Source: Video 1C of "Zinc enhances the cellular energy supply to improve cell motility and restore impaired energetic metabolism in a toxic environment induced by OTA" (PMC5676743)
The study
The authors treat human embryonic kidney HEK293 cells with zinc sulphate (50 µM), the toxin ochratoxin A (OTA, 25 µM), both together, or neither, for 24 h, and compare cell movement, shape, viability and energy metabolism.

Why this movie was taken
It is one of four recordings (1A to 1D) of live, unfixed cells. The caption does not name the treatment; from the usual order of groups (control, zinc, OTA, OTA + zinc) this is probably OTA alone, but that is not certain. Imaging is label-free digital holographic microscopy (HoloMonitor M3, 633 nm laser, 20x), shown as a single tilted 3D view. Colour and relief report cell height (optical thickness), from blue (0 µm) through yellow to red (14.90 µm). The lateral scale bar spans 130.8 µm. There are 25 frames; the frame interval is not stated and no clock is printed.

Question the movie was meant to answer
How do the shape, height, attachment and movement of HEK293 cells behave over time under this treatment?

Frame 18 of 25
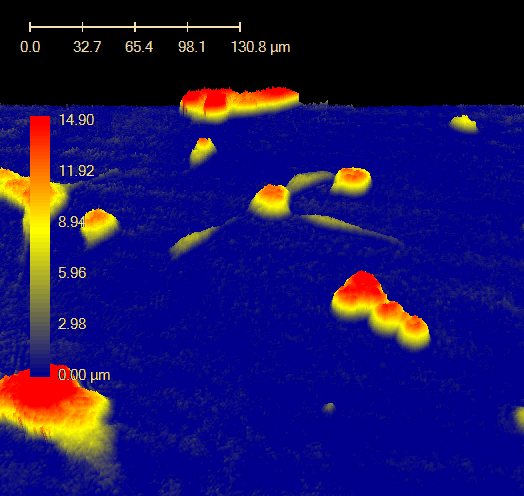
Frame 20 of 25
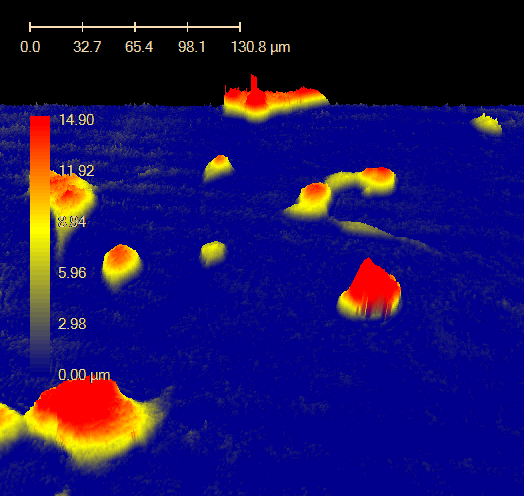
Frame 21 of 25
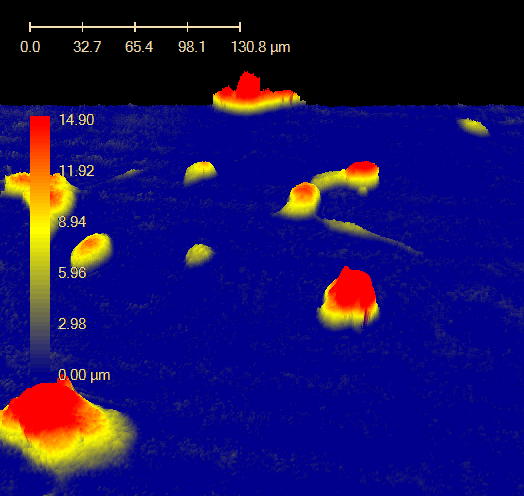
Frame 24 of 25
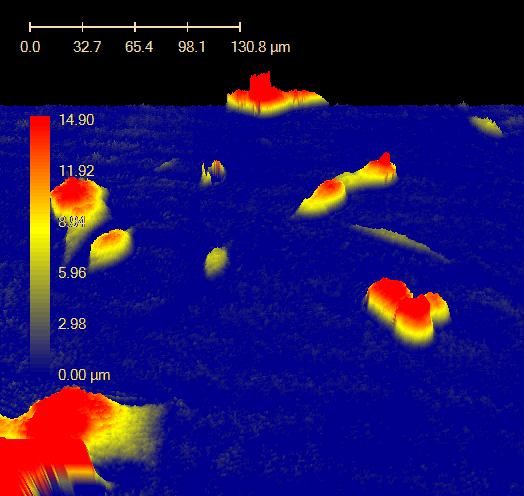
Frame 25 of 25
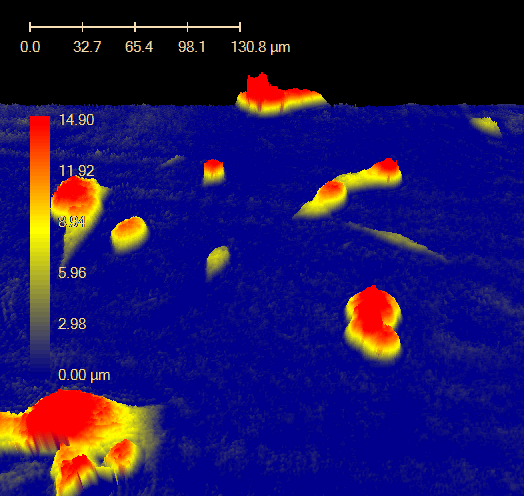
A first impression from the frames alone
Two neighbours lose the same hub but respond in opposite ways. The left arm is joined to the hub at frame 17, held only by a fine strand at frame 18, free by frame 19 and a small dome at frame 20. Loss of the link thus comes before the collapse. The right arm also loses its link, around frames 20-22, yet stays long and flat to the end. If the left arm's spread shape depended on being pulled at one end, release would collapse it, while the right arm probably has enough substrate adhesion at both ends. This suggests rounding may spread through a connected culture by loss of mechanical support as well as by direct toxicity in each cell. One cell of each kind cannot prove it.

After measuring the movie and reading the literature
Two cells lose one neighbour; one shortens
In a toxin-treated culture, two long cells came loose from the same neighbour a few hours apart; one drew in to a low mound and the other stayed long, but the pictures cannot show whether losing the link caused the shortening.

What cannot be tested comes first. The movie has no measure of tension or adhesion, no cut link and probably one frame per hour (inferred from Fig. 1). The causal claim is therefore open, and the count does not favour a general rule. I could score four releases: left arm, right arm, and one spindle in movie 1D twice. Two were followed by compaction within about two frames; two were not during the two or three frames available. Two cells in this movie, the hub and its upper-right neighbour, rounded or compacted while still linked.

The contrast between the two arms is real. Rectified to the paper's top-down panel, the left cell stays about 34 um long through frame 17 and measures 28.5, 25 and 17 um in frames 18-20. Its height rises from about 5.1 to 7.75 um at nearly constant area. It ends as a low mound, not a tall dome, and lengthens slightly later. The right cell loses its link at frame 22 and is 33-38 um long in the last three frames, without gaining height. It was not static: it shortened by about a quarter while still attached. The paper's own panel shows the same contrast near frame 21.

The order of events is only partly as claimed. The left strand thins from 2.6 to 1.2 um and becomes unmeasurable at frame 18, but the cell is already shorter then. Link loss precedes final rounding, not the start of shortening.

I rechecked whether the hub was stretching the left link. Using its front edge, to reduce displacement by height, the distance to the left cell's far end runs 55, 60, 58 and 64 um over frames 14-17. This leans toward stretching but is non-monotonic and within possible rectification error. The right strand thinned too, without such lengthening. Because the field drifts, I also cannot say which end of the left cell moved.

Movie 1D gives one outcome each way: its spindle stayed long after one release, with some height gain, and became a dome after the next. It may be two cells, and its identity across frames 12-13 is inferred. Movies 1A and 1B gave no clean single-link release, so they are not controls for this question.

The source paper reports OTA rounding, not its relation to links. Rounding after partial release is known (PMC10165398). What remains new is one paired example. I read it as an ordinary spindle contraction, to which link loss may or may not have contributed. Spread of rounding through a culture is not shown.

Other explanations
1. Cell-autonomous contraction or adhesion loss under treatment, with link loss as consequence or coincidence: about 40%. For: shortening already present at frame 18; hub and upper-right cell round while linked (2 of 2 examined); the paper reports OTA rounding. Against: strand thinned for 1-2 frames before the body shortened. Needs adhesion or myosin imaging; cannot be run.
2. Ordinary hourly shape change: about 10-15%. For: a mound flattens and rounds again in frames 9-11; the left cell re-elongates slightly; the right cell shortens and lengthens by about a quarter without rounding. Against: the left cell halved its length.
3. Perspective, display or drift artefact for the contrast itself: <5%. It persists after rectification and in the top-down panel. Perspective and display relief did affect my first hub distances, and drift prevents saying which end of the left cell moved.
4. Release as a sufficient trigger: 2 of 4 releases lack compaction. The 1D spindle kept 81-90 image pixels of length (threshold 3, unrectified) in frames 8-9 after losing its lower strand, although its height rose from 6.0 to 7.1 um. After the second loss it was a triangle at frame 12 and a dome, about 11 um high, by frame 14. It may be two cells, and identity across 12-13 is inferred.

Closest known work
Nearest: PMC10165398 (opened in passages). Partial loss of substrate adhesion triggers actomyosin remodelling, further adhesion loss and rounding; its introduction notes rounding after loss of substrate and/or neighbours. Same: partial release followed by rounding. Differs: HeLa, enzyme or drug detachment, minutes. Left as new: only a single paired example of link loss with different outcomes in a toxin-treated HEK293 culture.
PMC5988567 (opened in passages): tension builds across a contact as nearby matrix adhesions disassemble and drives separation. Same: separating contacts can carry tension. Differs: neural crest collisions; tension was not measured here.
PMC6468687 (opened in passages): toxins make cells rounder and thicker by digital holography. Same: readout. Differs: ricin/abrin, population measures.
PMC5676743 (source, opened in passages): OTA rounding without link analysis.
PMC12528690 (abstract only): apoptotic retraction leaves a footprint; loosely related.

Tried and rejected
Withdrawn from my first report: that the left cell pulled in toward its far end (not shown, since left-far to right-far distance itself changes from 109 to 117 um between frames 17 and 18 and to 137 by frame 25, and the stage drifts), and that the hub clearly stretched the left link (the peak-based 56 to 66 um of a check became a non-monotonic 55 to 64 um when relief was minimised). Raw tilted lengths were replaced by rectified ones. Volume claims were rejected: summed height rises about a third at constant area, but residual perspective may contribute. Drift correction by two reference cells failed because they move too. A full link-loss versus rounding count across all cells was not made; at this sampling, with drift, identities are unreliable. Searches found no paper scoring link loss against rounding under OTA; absence in those searches is not proof.

